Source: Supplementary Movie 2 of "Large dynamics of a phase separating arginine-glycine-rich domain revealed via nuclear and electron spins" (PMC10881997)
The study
The authors mix a synthetic 36-residue arginine-glycine-rich peptide from coilin, the scaffold protein of Cajal bodies, with polyU RNA in a test tube. Liquid-like droplets form by phase separation, and they study these by microscopy, NMR and EPR. There are no cells.

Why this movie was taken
It is part of the basic description of the droplets, made with 0.4 mM peptide and 1 mg/mL polyU RNA in buffer (pH 6.5, 150 mM NaCl). Confocal fluorescence, single panel. Green is SYBR Gold, a dye that binds nucleic acid and so reports the RNA; the peptide is not labelled here. The thin coloured circles appear to be overlays from tracking software (TrackMate) marking selected droplets; they are not a second dye. The printed clock runs from 38.662 s to 48.663 s over 83 frames, about 0.12 s apart. Scale bar 1 µm.

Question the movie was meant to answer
How do the droplets move in solution, and what happens when droplets come close to each other?

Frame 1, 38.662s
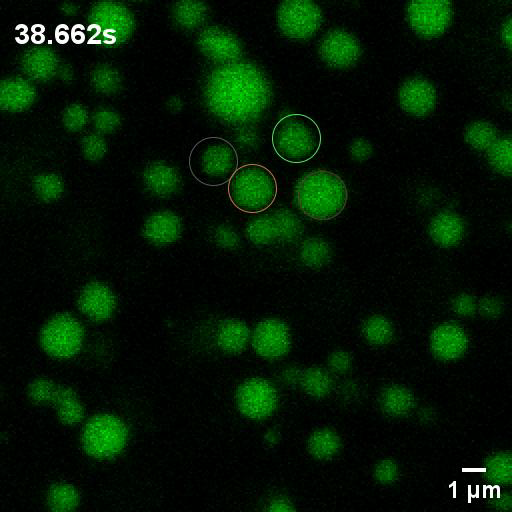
The coilin peptide and polyU RNA have already separated into an RNA-rich condensed phase, suspended as droplets in a dilute one. The arginines carry positive charge and polyU's phosphates negative charge. In similar RG-rich systems, many weak, short-lived contacts of this kind (charge pairing, plus arginine stacking on bases) hold a network together while letting it flow, and release of counterions helps drive it. SYBR Gold reports only the RNA, which is concentrated in the droplets and nearly absent between them; the unlabelled peptide is presumably there too.

Most droplets are round and about 1 to 2 µm across, as expected where surface tension shapes a liquid, and the largest, near 2.7 µm, may have grown by earlier mergers. RNA signal looks fairly even inside each droplet, with no obvious core or shell. Dimmer, blurred droplets probably lie above or below the focal plane, so they need not hold less RNA.

Several droplets sit close together or appear to touch, including a pair just below the tracked group, but overlap in depth could mimic contact. The experiment now asks whether thermal motion brings droplets together, and whether neighbours then fuse and round up, stick, or drift apart. One frame cannot show motion or fluidity.

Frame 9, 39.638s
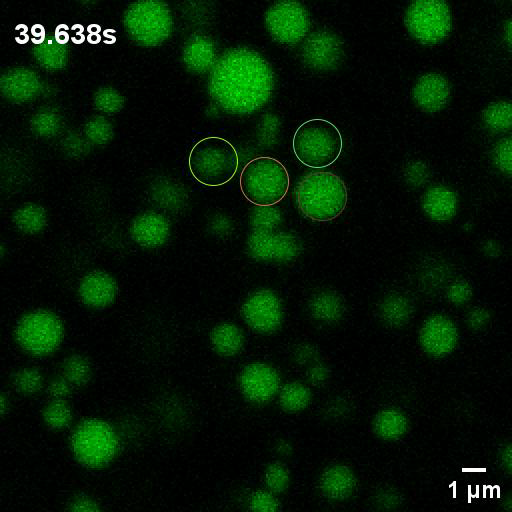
The droplets are wandering by what looks like Brownian motion, as solvent molecules buffet them. In one second they shift by about 0.5 to 1.7 µm in unrelated directions, including neighbours, so bulk flow cannot explain most of it. Smaller droplets tend to go farther, as thermal motion predicts, but most steps imply diffusion at roughly half the rate expected for free spheres of this size in water. A nearby coverslip, crowding by other droplets or a slightly viscous dilute phase could slow them. They also move in depth: the left-hand tracked droplet fades and blurs, while others sharpen or appear, probably by crossing the focal plane rather than losing or gaining RNA. That droplet stayed visible while its tracking circle was absent.

Closeness alone has not produced lasting fusion. Two adjacent droplets below the centre shift round each other and separate from 1.6 to about 2 µm, centre to centre, still round. Under the tracked group, the earlier pair briefly looks like one brighter droplet, then a cluster of three outlines appears with a third neighbour, which favours overlap in depth over merging. The three right-hand tracked droplets have meanwhile drawn closer but remain distinct.

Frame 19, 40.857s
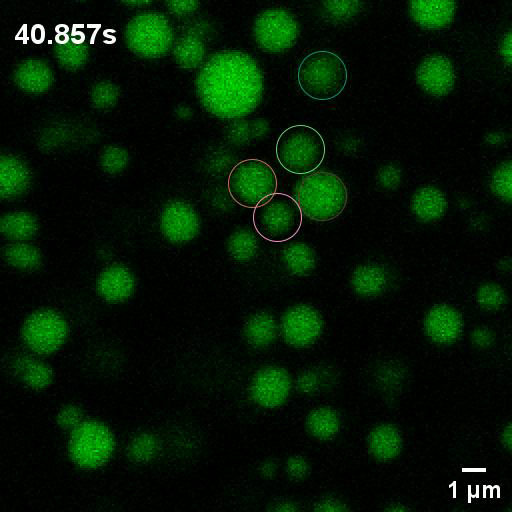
Encounters between droplets are still ending in separation. The cluster of three below the tracked group opens within about 0.6 s into three round droplets with dark gaps between them, one of which now carries a tracking circle. This strengthens the earlier reading of overlap in depth or brief contact: true coalescence would have left fewer, larger droplets.

The tracked droplets behave differently. The middle one drifts away from its right-hand neighbour, while the upper one slides in until it nearly touches that neighbour, still as a separate round body. The right-hand droplet itself barely moves for 1.2 s, although diffusion should carry a droplet of its size several tenths of a micrometre; it is perhaps held at a surface, which these frames do not show. The left-hand tracked droplet fades, probably out of focus.

Lower down, the former pair travels roughly 1.5 µm in the same direction, unfused. Shared motion of the fluid between neighbours, or local flow, could explain this.

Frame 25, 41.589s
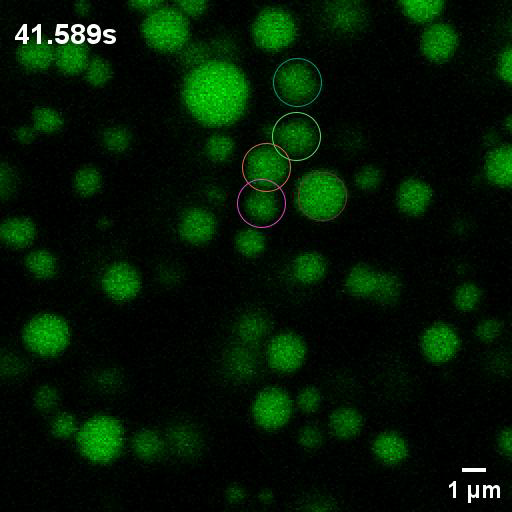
Neighbouring droplets are still exchanging places without fusing, so closeness alone is not enough to merge them within a second or so. The upper tracked droplet retreats from the right-hand one it had nearly touched and settles beside the middle one, about 1.8 µm away centre to centre, where their edges nearly meet. The small lower one passes close beside the right-hand droplet, then slides beneath the middle one. By 41.589 s, four droplets form a loose chain, each still round. Its circle vanishes and returns, but the small droplet itself persists.

The right-hand droplet remains fixed, now for about 3 s, while the largest droplet, which should diffuse more slowly, shifts roughly 0.6 µm. This strengthens the guess that it is held at a surface. Lower down, the pair that had travelled together draws in to about 1.5 µm at 41.223 s and reopens to 1.7 µm as its smaller member blurs, so it meets again without merging.

Perhaps a thin liquid film or net surface charge keeps droplets apart; condensates of another arginine-rich peptide with polyU do carry net negative charge (PMC11053090). Some may simply pass at different depths. Right of centre, two blurred droplets look joined; overlap in depth could explain this.

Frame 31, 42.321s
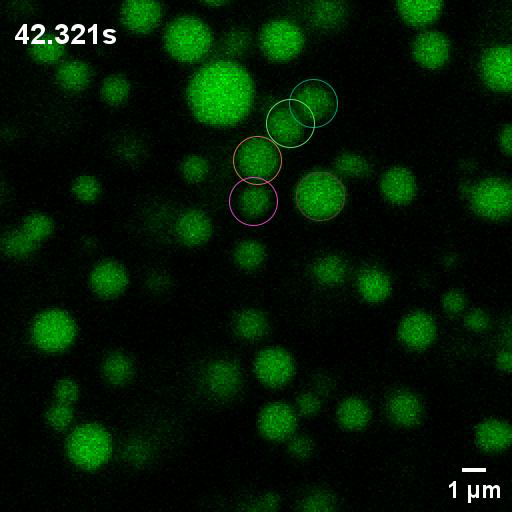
The RNA droplets now give their first real candidate for coalescence. Right of centre, the two blurred droplets separate slightly, then tilt into an elongated body by 41.955 s, which becomes a shorter oval and then one brighter, round droplet within about 0.25 to 0.35 s. A liquid neck widening under surface tension would follow this course and would suggest a fluid peptide-RNA network. Yet the product is only about 1.4 µm across, whereas two partners near that size should make one about 1.8 µm, though blur makes the starting sizes uncertain. One droplet passing above the other while sharpening into focus remains possible.

A pair at the left edge shows how this can happen. It comes into contact at 41.833 s, looks like one brighter body at 42.077 s, and shows two lobes again 0.12 s later, about 1.0 µm apart, centre to centre. Liquid that had joined would not part so fast, so one droplet probably swung over the other.

The two uppermost tracked droplets close from about 2.3 to 1.4 µm and overlap in outline, then reopen to 1.6 µm unmerged, while the middle and upper ones stay side by side 1.7 to 1.9 µm apart. The right-hand tracked droplet stays put, still consistent with surface attachment.

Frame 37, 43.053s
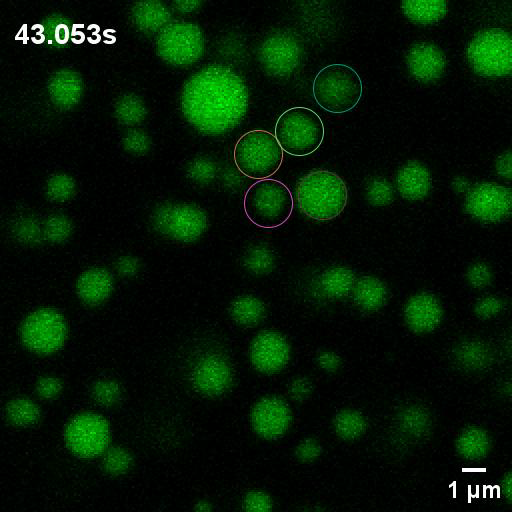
Thermal motion keeps bringing droplets together and pulling them apart, but some pairs now stay together as unfused twins. The left-edge pair, in contact since 41.833 s, turns by about 45 degrees while its lobes stay 0.9 to 1.3 µm apart, centre to centre, close to the sum of their radii. It neither fuses nor leaves in 1.2 s. The middle and upper tracked droplets likewise stay 1.7 to 1.9 µm apart, nearly touching. Weak adhesion could hold such twins, though chance remains possible. The two uppermost tracked droplets, nearly touching before, part from about 1.6 to 2.4 µm.

Left of centre, a droplet brightens as a blurred neighbour overlaps it, then shows two lobes again. Depth overlap can therefore mimic a merger, which weakens brightening as evidence in the earlier candidate. What appears to be that candidate's product stays single for another 0.7 s, so fusion remains possible but unproven; its left-hand neighbour closes to about 1.4 µm without merging.

The right-hand tracked droplet has shifted under 0.05 µm while the larger one moved about 0.35 µm, still favouring surface attachment. Perhaps surface charge or slow film drainage makes most contacts unproductive.

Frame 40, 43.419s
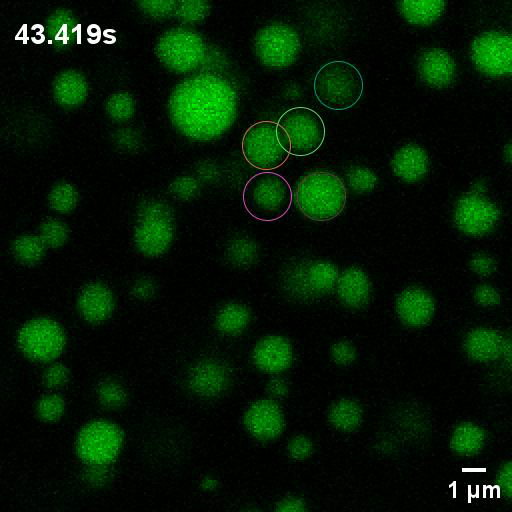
Droplet twins persist without merging. At the left edge, the pair in contact since 41.833 s blurs into one elongated body at 43.175 s and shows two lobes again at 43.297 s, still about 1.2 µm apart, centre to centre. It is one twin tipping through the focal plane, so elongation alone cannot prove a neck. Two droplets diffusing independently would seldom stay this close for 1.6 s, so weak attraction is plausible.

Left of centre, an overlapping pair travels and turns together: the brighter droplet moves about 1.5 µm while its dim partner swings from beside it to above it, with centres 0.8 to 1.2 µm apart. That is less than their summed radii, near 1.4 µm, so the partner sits partly above or below. A fused pair would have rounded up; shared travel suggests adhesion or hydrodynamic coupling.

The earlier candidate's product remains single. The middle and upper tracked droplets close from about 1.9 to 1.7 µm, appearing to touch, after 1.8 s side by side. The right-hand one shifts under 0.05 µm while the largest droplet moves about 0.5 µm, again favouring surface attachment.

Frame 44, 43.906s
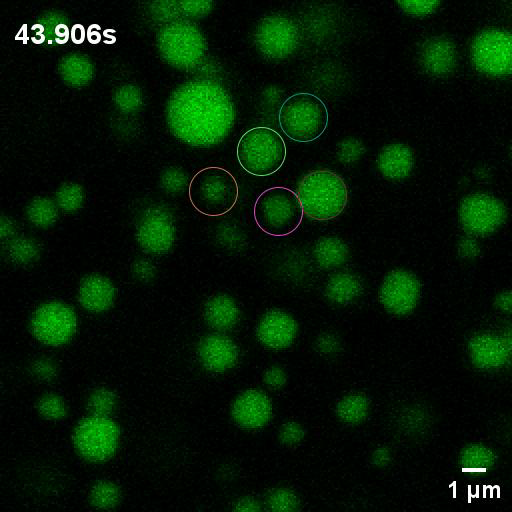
Encounters between the droplets keep reversing, and this interval further weakens the earlier coalescence candidate. What appears to be its product, right of centre, joins its left-hand neighbour in one elongated body by 43.662 s, then reopens into two droplets about 1.6 µm apart, centre to centre, with a dark gap by 43.906 s. Liquid droplets sharing an open neck should round up, not split without a pulling force, so passing at different depths or brief contact across an intact film is likelier.

At the left edge, the twin swaps partners. A third droplet joins it in a chain of three by 43.540 s; the outer member then drops away and blurs, while the inner one keeps touching the newcomer, about 1.3 µm apart. Contact is therefore reversible and each droplet keeps its own surface.

The middle and upper tracked droplets loosen only from about 1.7 to 2.1 µm and stay neighbours; their circles have jumped to other droplets, so the apparent leaps are not real motion. The small lower droplet nearly touches the right-hand one, which still barely moves. Near the lower left, a large droplet loses a dim partner below while another reaches its upper edge, unmerged.

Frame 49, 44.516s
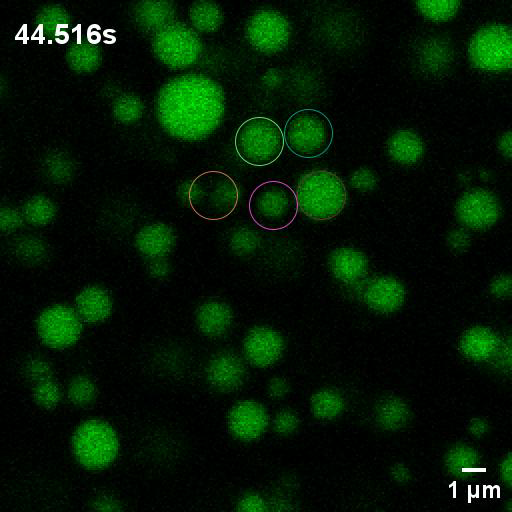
The pair right of centre meets again, giving the strongest fusion candidate so far, though still not a clear one. Its droplets close from about 1.6 µm, centre to centre, to overlapping lobes by 44.150 s, become one oval by 44.272 s, and end as a single brighter, round droplet at 44.516 s. Neck growth driven by surface tension would give this sequence. However, the final droplet is only about 1.5 µm across, whereas two partners of about 1.4 µm should make one near 1.8 µm. A dim, blurred body also appears beside the oval and remains between it and its right-hand neighbour, so one partner may simply have slipped out of focus.

Other encounters reverse: the large lower-left droplet and its dim upper partner part from about 1.6 to 2.3 µm, as does the pair below the centre (1.7 to 2.3 µm). The two bright left-hand droplets come almost into contact, still round. The right-hand tracked droplet stays put while the largest moves 0.5 µm, still consistent with surface attachment.

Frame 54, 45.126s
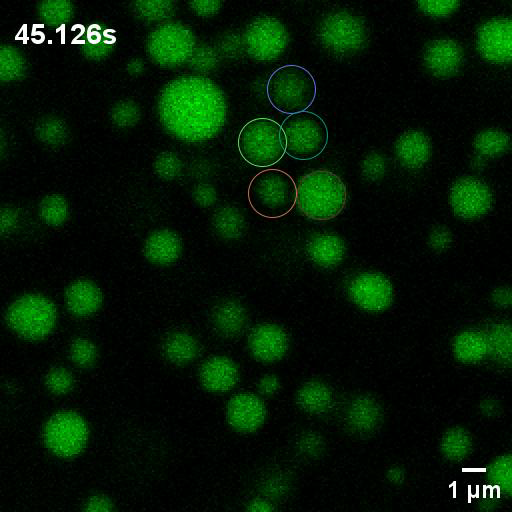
Thermal motion again reverses several encounters, and the latest fusion candidate weakens. The candidate's round product, right of centre, becomes an oval again at 44.760 s and is nearly round by 45.004 s, still only about 1.5 µm across. A relaxed liquid droplet should not re-stretch without another body or a force, so a second droplet probably passes above or below it. The dim body beside its right-hand neighbour disappears as that neighbour becomes slightly larger and oval; this could be a merger or overlap in depth.

The two bright left-hand droplets, nearly touching before, part from about 1.7 to 2.3 µm, centre to centre. Two smaller ones below them meet, then separate.

The upper tracked pair, the same two droplets that settled together at 41.589 s, stays 1.7 to 2.1 µm apart and ends near 1.7 µm, edges almost meeting. After 3.5 s together it looks like a persistent twin that does not fuse; weak attraction across an intact liquid film could explain both.

The right-hand tracked droplet stays fixed, but the largest also shifts only about 0.1 µm, so this interval adds little support for surface attachment.

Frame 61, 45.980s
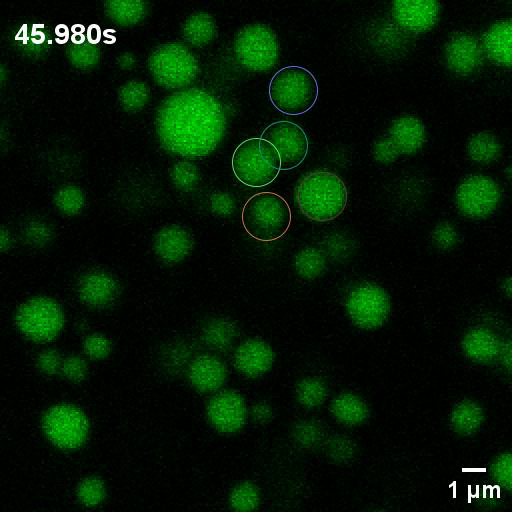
This interval removes the strongest fusion candidate and strengthens the case for unfused twins. Right of centre, the 1.5 µm "product" stretches by 45.370 s and then opens into a sharper droplet about 1.3 µm across and a dim one, 1.4 µm apart, centre to centre. A fluid droplet would not divide like this without a pulling force, so that apparent merger was probably overlap in depth. Its right-hand neighbour, oval before, rounds within about 0.25 s and stays single, near 1.8 µm. Surface-tension relaxation after a merger would look like this, but so would an overlapping partner drifting away.

The upper tracked pair holds together throughout, 1.6 to 1.8 µm apart and both still round, now for more than 4 s. Independent diffusion would rarely keep two droplets so close for so long, so they probably attract weakly or are confined together, yet something stops their surfaces joining. Another pair at right closes to 1.1 µm, still two-lobed.

A faint bridge between two small droplets below the largest one vanishes, leaving both intact; it was probably a blurred third droplet. The right-hand tracked droplet shifts under 0.1 µm while the largest moves 0.6 µm, again favouring surface attachment.

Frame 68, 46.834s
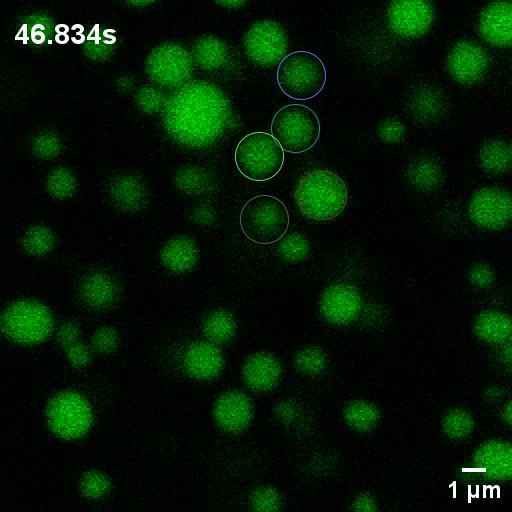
Thermal motion keeps mixing the droplets without a lasting merger. Three small droplets at lower left show only two outlines for about 0.25 s, then three again by 46.834 s; liquid bodies that had merged would not be expected to separate so soon, so one probably passed over another or briefly left focus. Right of centre, the 1.8 µm droplet that had rounded up gains a dim body at its side. If that is its earlier partner, its oval shape also came from overlap in depth.

The upper tracked pair loosens only slightly, from about 1.6 to 1.85 µm, centre to centre, and remains a twin after 5 s. The two-lobed pair at right opens from 1.1 to 1.9 µm, its larger member blurring, so contacts differ widely in how long they last.

Around the largest droplet, a small neighbour moves in until their outlines touch, yet both remain distinct. The large lower-left droplet turns slightly oval with no visible partner, perhaps from a hidden overlap or movement during scanning. The right-hand tracked droplet shifts under 0.1 µm, the largest about 0.4 µm, still suggesting surface attachment.

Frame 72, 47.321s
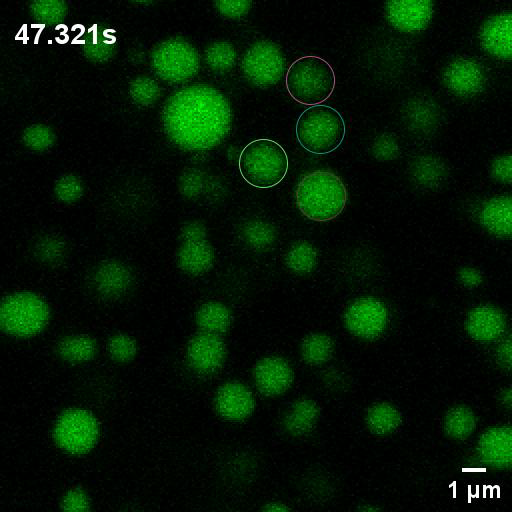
The longest-lived twin now comes apart. The upper tracked pair, side by side for more than 5 s, opens from about 1.85 to 2.75 µm, centre to centre, between 46.834 and 47.078 s, leaving two round droplets. Whatever held them was weak enough for thermal motion to break, and no shared neck had formed.

At lower left, Brownian motion brings two of the three small droplets into a new, weak fusion candidate. About 1 µm apart, they still show separate outlines at 47.077 s, become one oval within 0.12 s and remain oval at 47.321 s. An open liquid neck could do this, but this trio has already lost and regained an outline, so overlap in depth is at least as likely.

Below the right-hand tracked droplet, two small ones close from about 1.6 to 1.3 µm, then part to 2.1 µm. Left of centre, another pair closes from 1.9 to 1.1 µm but keeps two lobes. Right of centre, the 1.8 µm droplet loses its dim companion without clear growth, favouring defocus over merger. The right-hand tracked droplet stays put, but the largest moves under 0.2 µm, adding little evidence for surface attachment.

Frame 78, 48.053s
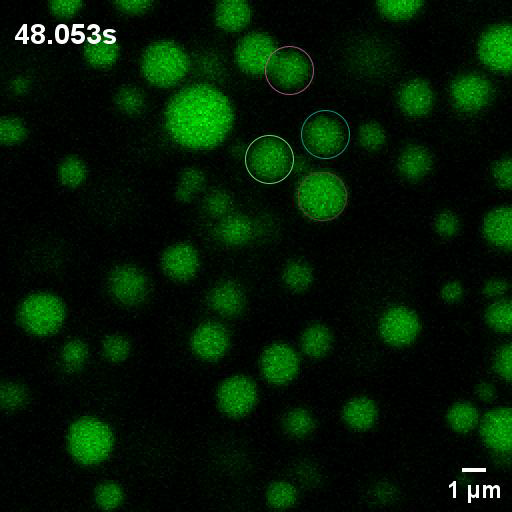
A new fusion candidate appears left of centre, but its RNA signal argues against a merger. The pair that had closed to 1.1 µm, centre to centre, becomes one elongated body at 47.443 s, is a slight oval at 47.565 s and a round droplet by 47.687 s. Surface tension could close a neck this fast. Yet the round droplet stays near 1.33 µm across, the larger partner's size before contact, whereas adding a partner of about 1 µm should give roughly 1.5 µm. Its total SYBR Gold signal is also almost unchanged instead of rising by about a quarter. At 47.687 s a dim body appears 1.4 µm away on the side where the partner was last seen, so the partner probably slid off and left focus.

The lower-left candidate weakens: its oval rounds, elongates again and loses signal, ending only slightly over 1 µm across. Near the bottom, another body changes repeatedly between two-lobed, oval and round, most simply explained by two droplets overlapping in depth.

The uppermost tracked droplet closes from 2.1 to 1.6 µm on its left neighbour and touches it in outline, unfused. The right-hand tracked droplet stays put while the largest shifts about 0.1 µm, adding little evidence for attachment.

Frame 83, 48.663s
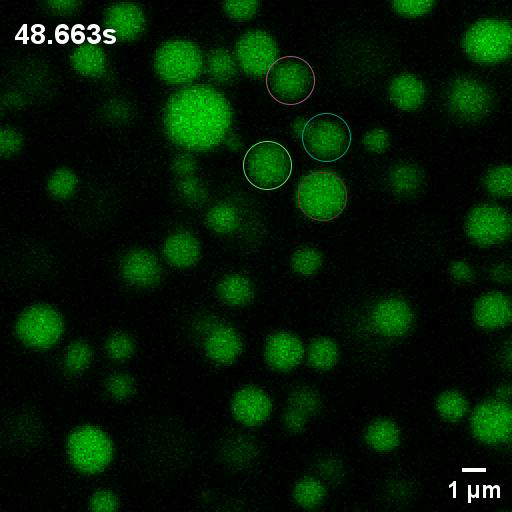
The movie ends with the droplets still diffusing, meeting and parting, and the clearest contact again fails to fuse. Below the centre, a smaller droplet closes on its neighbour from about 1.8 to 1.5 µm, centre to centre, and swings round to its side. Their outlines touch for roughly 0.3 s, then a narrow gap shows. Their summed radii are near 1.3 µm, so a thin layer of dilute phase may have stayed between them. Both look fairly sharp, so overlap in depth is a weaker explanation; an undrained film or surface charge may keep them apart.

At lower left, a third droplet sharpens into view. If it is the trio's missing member, it had left focus rather than fused. Near the bottom, the changing body swings between orientations within 0.12 s, then dims into two lobes, favouring separate droplets. The left-of-centre candidate still shows no growth.

Beside the largest droplet, one neighbour has stayed 2.3 to 3.0 µm away for over 6 s unfused, a second long-lived twin. The right-hand tracked droplet has moved under 0.1 µm net in 10 s, when mobile droplets of its size would move about 2 µm; surface attachment is likely. No merger is convincing, so this movie alone does not establish fluidity.

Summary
Arginine-rich coilin peptide and polyU RNA have already phase-separated into droplets when the movie starts (38.662 s). In similar systems, many weak, short-lived charge and stacking contacts hold such a phase together. SYBR Gold shows RNA concentrated in round bodies, mostly 1 to 2 µm across, with little between them; the peptide is unseen. The round shape fits surface tension. Thermal motion carries droplets in unrelated directions and through the focal plane, making them fade and return; small ones diffuse faster (about 0.3 µm²/s near 0.9 µm across) than large ones (0.07 for the largest).

Some droplets meet and part within a fraction of a second. Others form twins that stay side by side without fusing: the middle and upper tracked droplets from about 41.6 to 46.96 s, and a left-edge pair from 41.833 to about 43.54 s, which then swaps partners. Apparent mergers right of centre (42.321 and 44.516 s) reopen by 43.906 and 45.980 s. A third, left of centre (47.443 to 47.687 s), gains neither size nor RNA signal, so its partner probably left focus. One tracked droplet hardly moves for 10 s, so it is probably held at a surface. The population does not coarsen: the median size of round droplets is 1.3 µm at start and end.

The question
Droplets wander independently by Brownian motion, at about half the rate expected for free spheres in water; a nearby surface, crowding or a more viscous dilute phase could slow them. When they meet they either part or pair up as twins, and no encounter gives a convincing fusion. The longest twin keeps its centres 1.6 to 2.1 µm apart, close to its summed radii of 1.5 µm, for over 5 s, then parts within 0.25 s (47.078 s). Contact is therefore reversible and the droplets resist coalescence on this timescale. A single focal plane cannot tell every contact from overlap in depth, and slow fusion beyond 10 s is not excluded.

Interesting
1. Twins seem to attract yet not fuse. Independent diffusion at the measured rates would keep two droplets as close as the longest twin for 5 s in under 1% of cases, although it was picked from many neighbours. In a companion recording of the same kind of droplets, a 2.2 µm droplet keeps a 1.3 µm partner at about 2 µm for over 4 s. Weak attraction with a barrier at the surface could explain both; condensates of another arginine-rich peptide with polyU are negatively charged (PMC11053090), and similar charge could oppose the last step. A slowly draining film or a slow-relaxing network are alternatives, but [RGRGG]5-rU40 condensates flow like liquids beyond about 60 ms (PMC8595643), so an RG-RNA phase need not be solid. Confidence is moderate. Zeta potential across peptide:RNA ratios and salt, and optical-tweezer fusion, would test this.

2. A droplet about 2 µm across stays fixed while the larger 2.7 µm one moves about 2 µm net. Surface attachment is likely; confidence is high, because the other droplets show no shared motion of the size that image registration to that droplet would give them. Axial imaging and different coverslip coatings would confirm it.

3. One droplet stays beside the largest, 2.3 to 3.0 µm away centre to centre, in every frame from 42.321 to 48.663 s. Weak adhesion, confinement near a surface or slowed relative diffusion could explain this. Confidence that they stay neighbours is high, and in the cause low. Continuous 3D tracking with pair-correlation analysis, against inert beads of the same size, would test it.

